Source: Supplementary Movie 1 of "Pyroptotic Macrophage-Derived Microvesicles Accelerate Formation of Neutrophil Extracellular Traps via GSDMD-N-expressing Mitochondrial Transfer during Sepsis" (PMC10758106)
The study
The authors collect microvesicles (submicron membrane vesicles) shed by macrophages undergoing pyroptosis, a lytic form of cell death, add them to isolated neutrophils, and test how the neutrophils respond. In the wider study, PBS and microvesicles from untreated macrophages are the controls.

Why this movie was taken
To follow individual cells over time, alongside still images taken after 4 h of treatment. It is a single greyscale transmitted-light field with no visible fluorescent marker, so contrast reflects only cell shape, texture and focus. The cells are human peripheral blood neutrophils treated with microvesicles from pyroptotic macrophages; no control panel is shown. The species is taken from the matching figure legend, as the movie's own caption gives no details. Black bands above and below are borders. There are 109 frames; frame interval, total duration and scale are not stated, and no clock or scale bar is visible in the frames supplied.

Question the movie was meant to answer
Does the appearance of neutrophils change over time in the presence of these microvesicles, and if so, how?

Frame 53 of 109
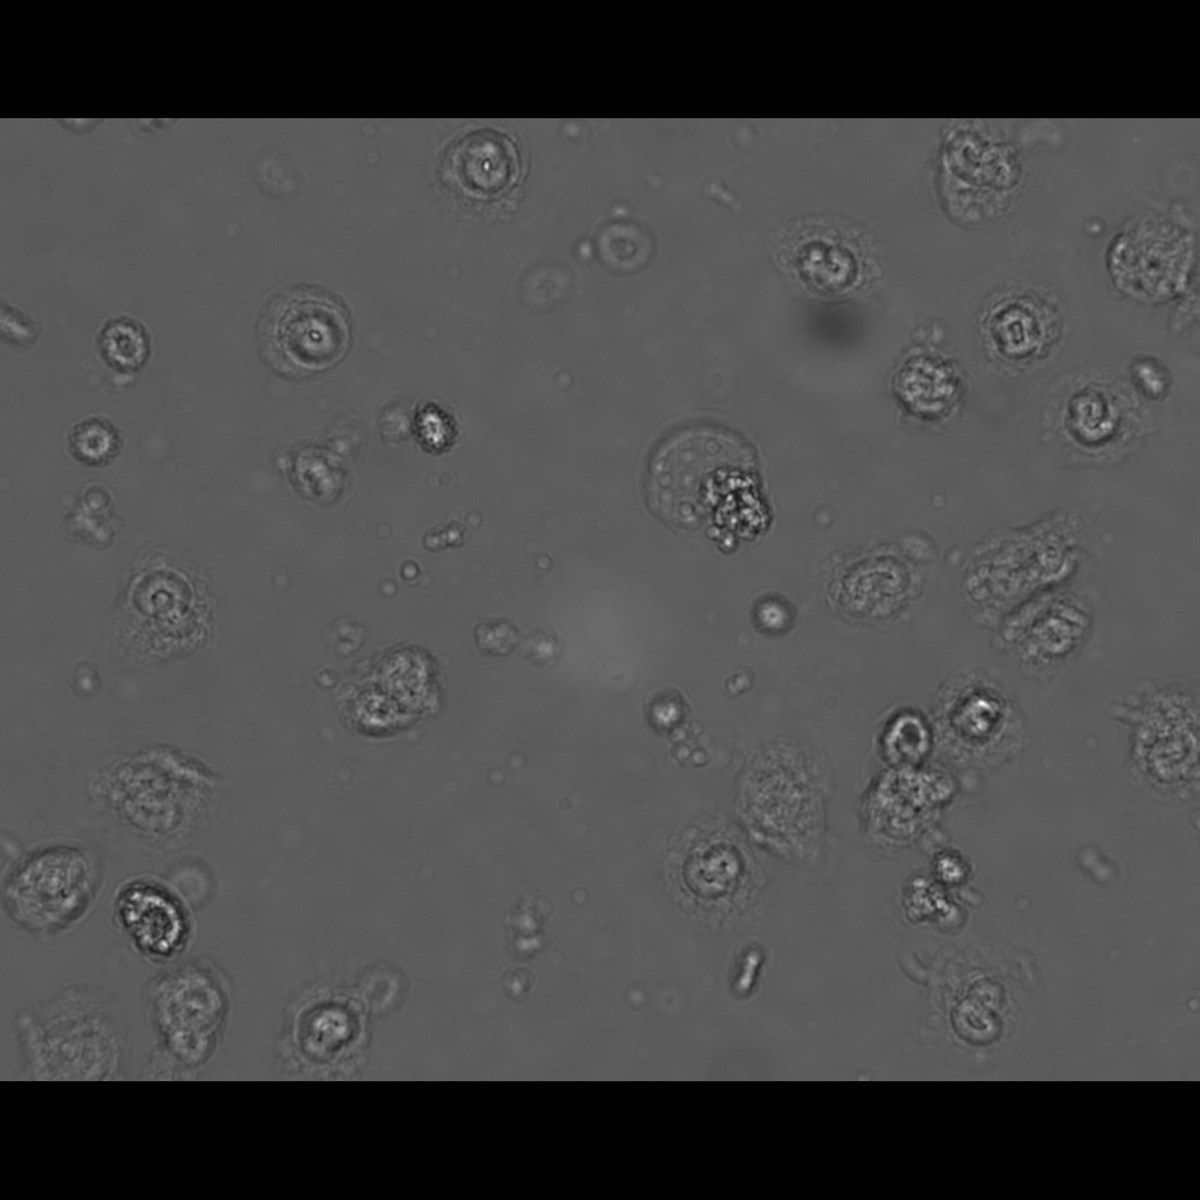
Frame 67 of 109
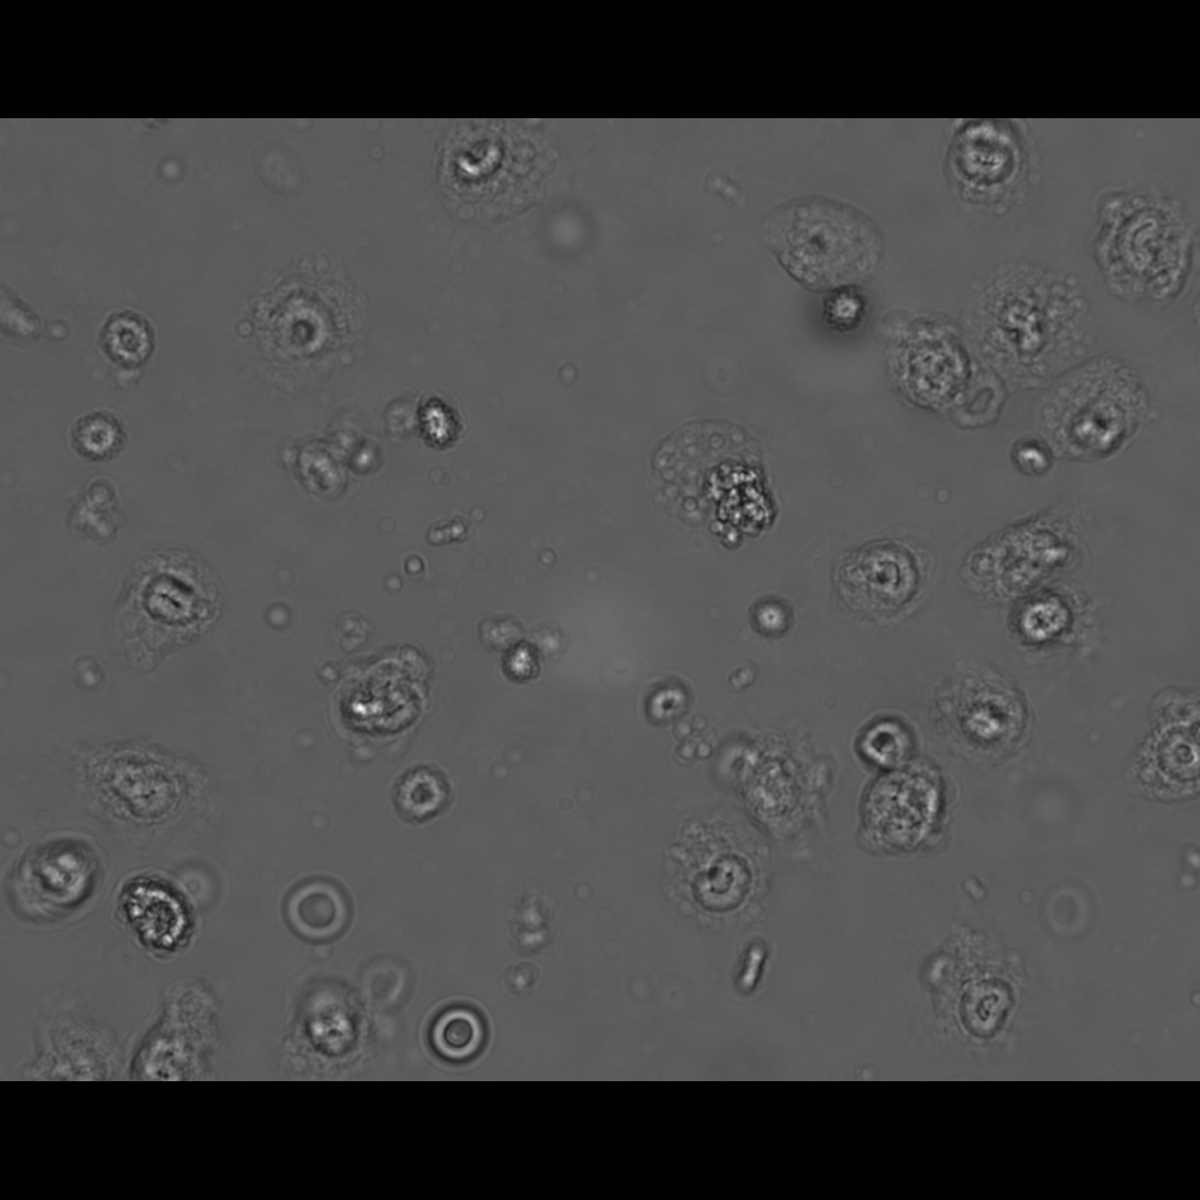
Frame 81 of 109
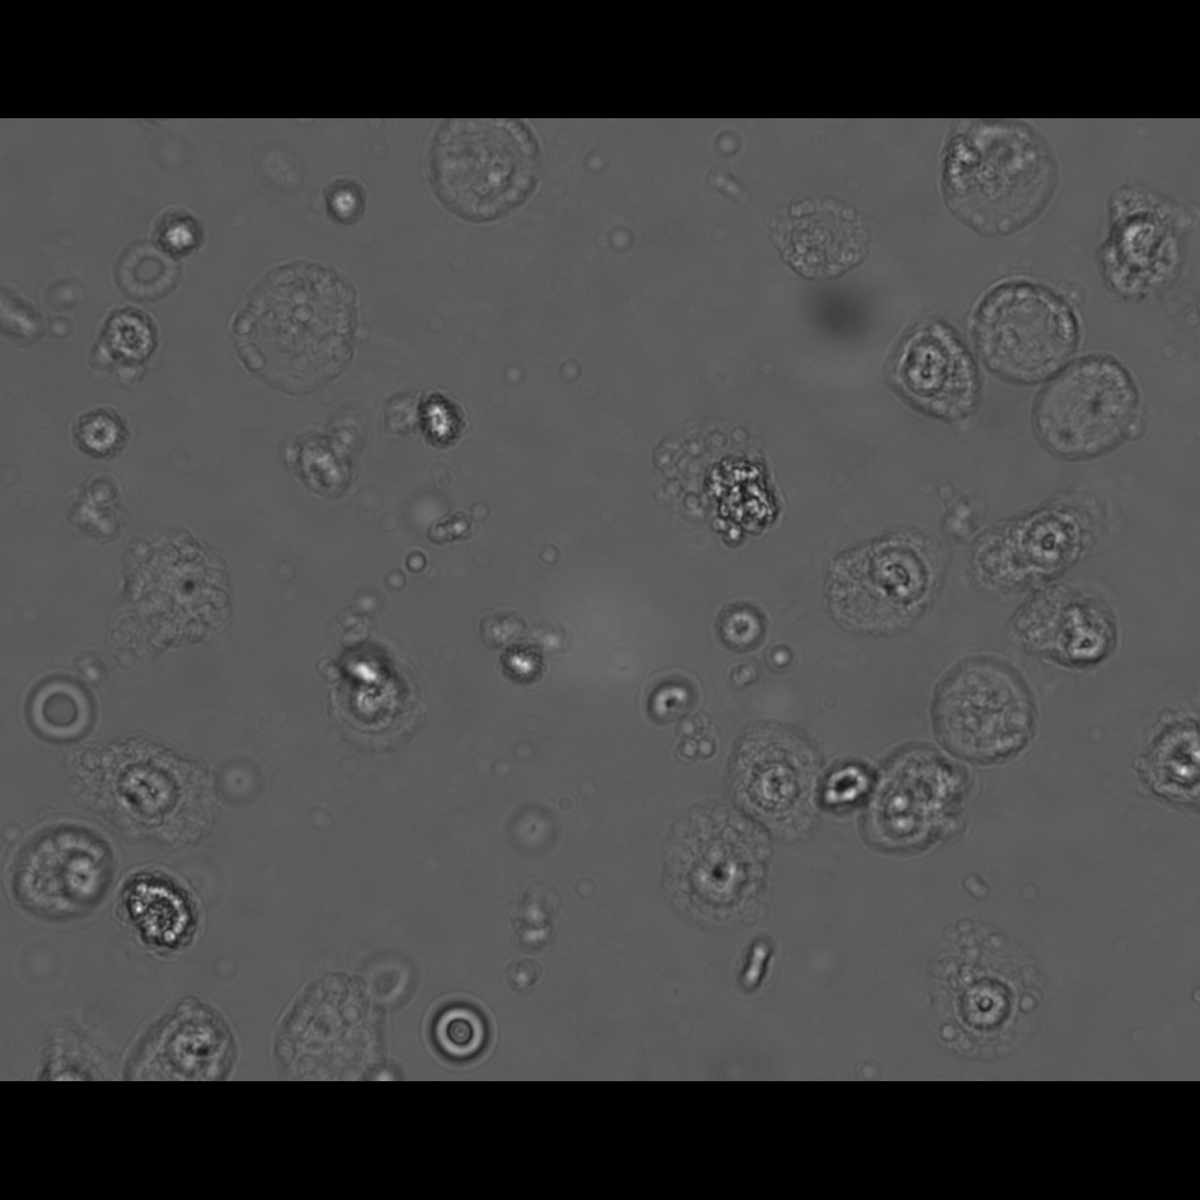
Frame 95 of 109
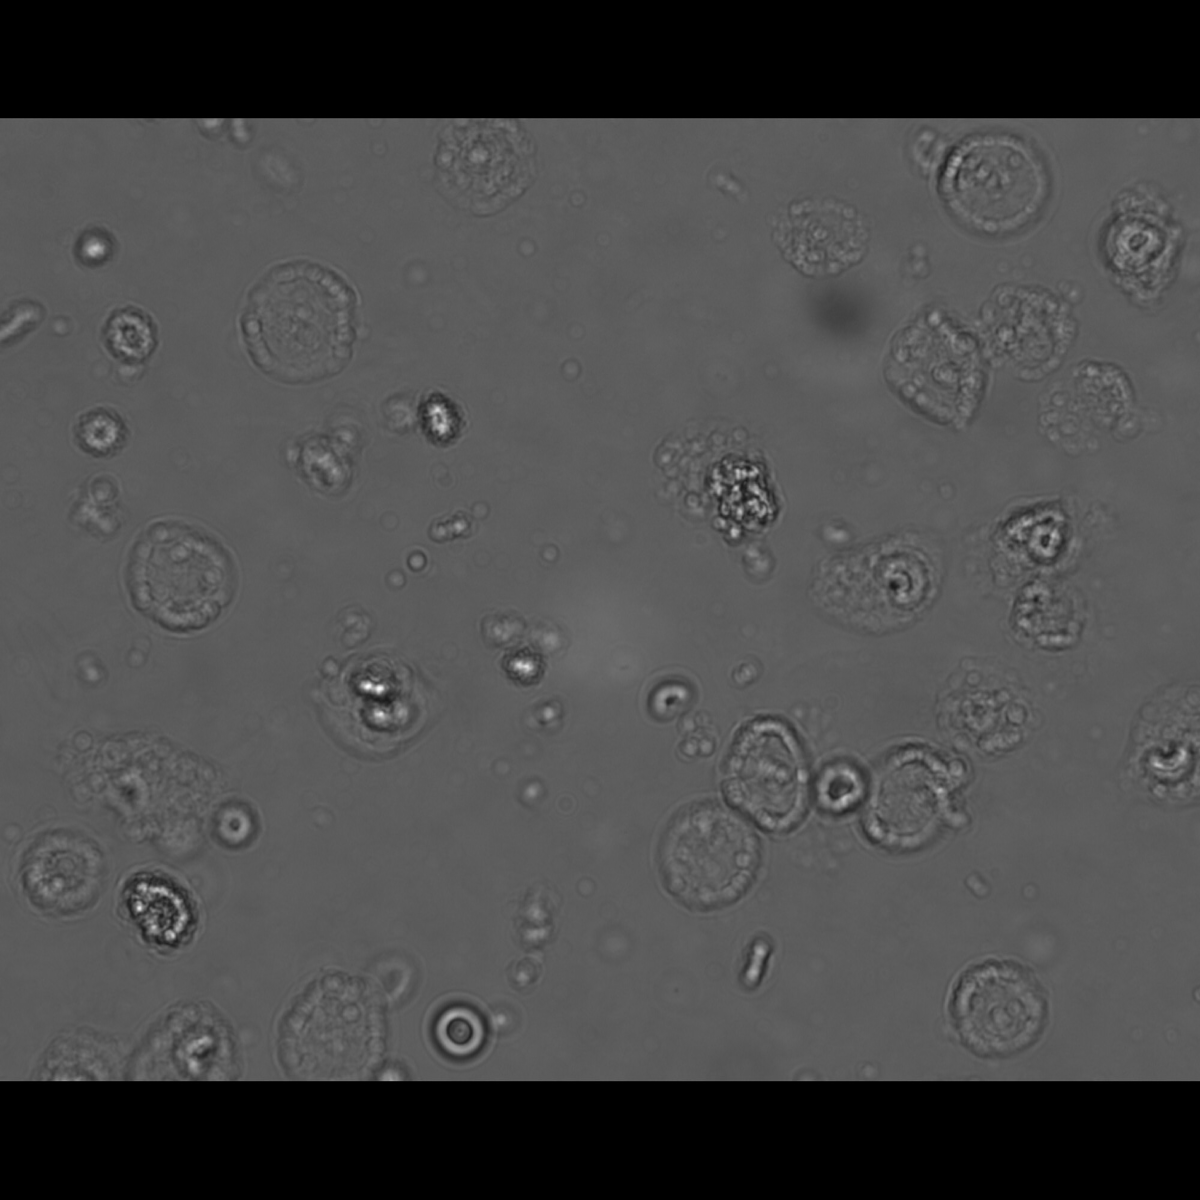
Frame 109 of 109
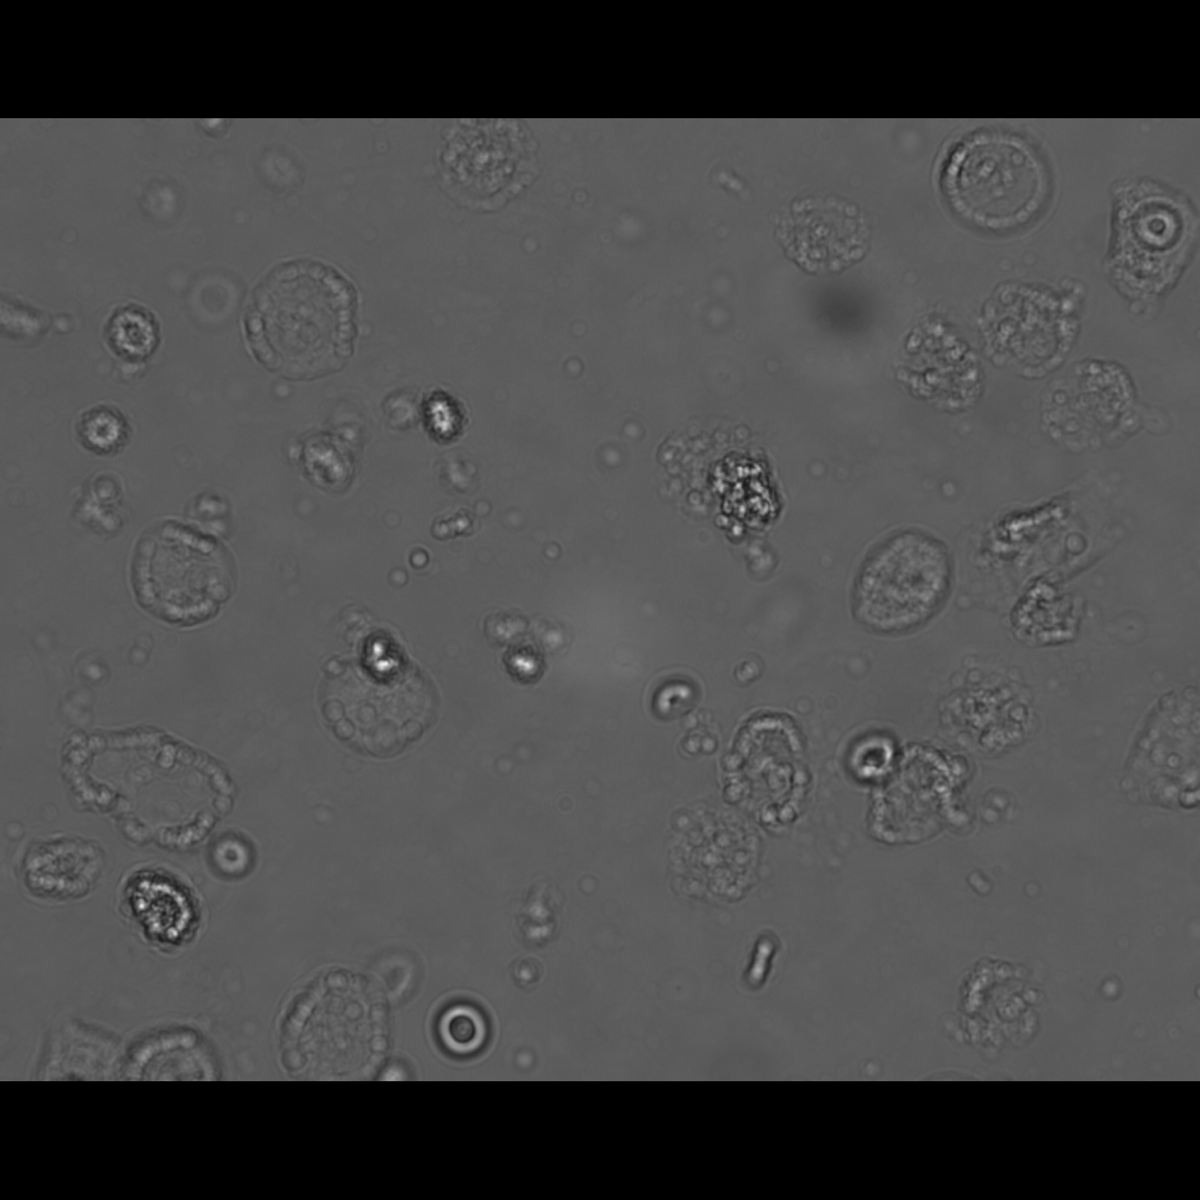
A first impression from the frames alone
Vesicle-like rings stay locked in place for about 50 frames after the rim fails, suggesting that a gel or scaffold holds the remnant together. Seen: the dome's rim loses contrast at frames 58–59. Its mosaic of ring-shaped bodies then keeps nearly the same arrangement to frame 109, while free particles elsewhere drift and tumble. Other ruptured cells also remain cohesive granular patches. Known: free submicron vesicles would disperse by diffusion and flow once a membrane opens. Inference: decondensed chromatin, residual cytoskeleton or adhesion to the substrate is retaining them. If it is chromatin, this is indirect label-free evidence for an otherwise invisible network, and the NET may stay within the original footprint rather than spread.

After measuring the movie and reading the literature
Burst neutrophils leave stationary patches of small vesicles
All nine burst neutrophils examined left a patch of small ring-like vesicles where the cell had sat, and the patch became still in the six followed long enough, but this unlabelled movie cannot say whether DNA, membrane, cytoskeleton or sticking to the dish holds it.

What holds the remnant together cannot be tested in this movie: it has no DNA or membrane marker, no DNase step and no control panel. What can be seen is the ending itself. In 9 of 9 ruptured cells examined, the swollen neutrophil loses its bright rim and leaves a cohesive patch of ring-like vesicles on its old site. In 6 of 9 the patch is seen to become still; the other three ruptured too late to judge. The dome the first reader described is the clearest case, with a texture correlation of 0.93 between frames 84 and 109 after drift removal.

Two of my own readings did not survive a further test. I had said that stuck debris remains as well as the rings do. Selected debris does jitter as little, but 87 of 100 vesicle peaks in five settled patches could be followed from frame 97 to the end, against 75 of 171 isolated blobs. The first reader's contrast is therefore largely right. I had also taken slow creep of upper rings as a sign of a compliant gel. A larger set of debris creeps as much or more, so that argument is dropped.

The inference of a gel or scaffold is still not shown. Only the dome, 1 of 9, had its rings fixed before the rim failed. In the others vesicles rearranged at rupture; in five of them they became still about 6-12 frames later, and visible area shrank in all nine. This fits collapse onto adherent basal membrane, which I rate at about 50%. Chromatin held in the footprint, about 30%, would also explain the high retention and could explain the early fixing in the dome. Membrane sheet or cytoskeleton takes most of the rest.

The source paper says the cells swelled and ruptured, and Fig. 2B stops before rupture. Figs 2D and 4E show DNA in spots and in webs across many cells, which speaks against NETs in general staying within a footprint. Fig. S5A is too coarse to show patches under DNase.

The nearest opened paper, PMC10418979, already describes a vesicle halo that persists through NETosis and local cloud-type NETs; PMC6138659 describes membrane left adhering as cells round up. What remains new is the post-rupture retention count for this stimulus, in nine cells of one field. DNA and membrane dyes, DNase added after rupture and a non-adhesive surface would decide the cause.

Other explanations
(1) Decondensed chromatin in the footprint holds the vesicles (about 30% as main cause). For: extracellular DNA under this treatment; higher retention than isolated blobs; in the dome, chromatin swollen before rupture could fix rings early. Against: no DNA is visible here; in 8 of 9 cells the mosaic was not fixed before rupture; Sytox webs in Figs 2D and 4E extend well beyond single cells.
(2) Residual cytoskeleton or membrane sheet (about 17%). For: a faint dome outline lasts to about frame 70; partial rims remain in two cells to frame 109. Against: the cytoskeleton is reported dysfunctional late in NETosis (PMC6138659).
(3) Drift, focus or encoding artefact (under 3%). Drift was removed; nine cells rupture at different frames; sharpness changes smoothly.

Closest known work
Nearest: PMC10418979 (passages opened): in PMA/A23187 NETosis, membrane vesicles form a 'halo' around the cell that 'persisted until the end of the observation'; 10-20% of NETotic cells give a local 'cloud'. Same: persisting vesicles, local remnants. Left as new: the stimulus, and frame-by-frame tracking of vesicle retention after rupture.
PMC6138659 (passages opened): decondensation, rounding, rupture, membrane left behind on the substrate; no post-rupture vesicle tracking in the passages.
PMC10897202 (passages opened): about half of visible EVs trapped in NETs in mouse liver; intravital, not one cell's remnant.
PMC6781793 (passages opened): RICM of adhesion to glass and PLL; no remnant tracking.
PMC5423591 (passages opened): live NETosis imaging; no vesicle retention found.
PMC7132277 could not be opened and was not used.

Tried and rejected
Withdrawn after the new test: I had read 0.7-1.4 px creep of the dome's upper rings as more than debris motion, on five debris pieces. With 33 tracked debris pieces over frames 84-109, median net motion is 1.01 px and 64% exceed 0.65 px, against 0.55 px and 43% of dome peaks. Creep is no evidence of compliance. Those debris pieces are fainter, so part of their motion may be localisation error.
Withdrawn: 'debris stays as well as rings'. Jitter matches for selected debris, but retention does not.
Narrowed: 'rings were fixed before rupture' holds for 1 of 9 cells.
Also rejected: one out-of-focus doublet that arrives beside the granular mass at frames 84-87 and stays, a single event; tracked debris piece 'tub', poor correlations before frame 58; Fig. S5A as a DNase test of retention.

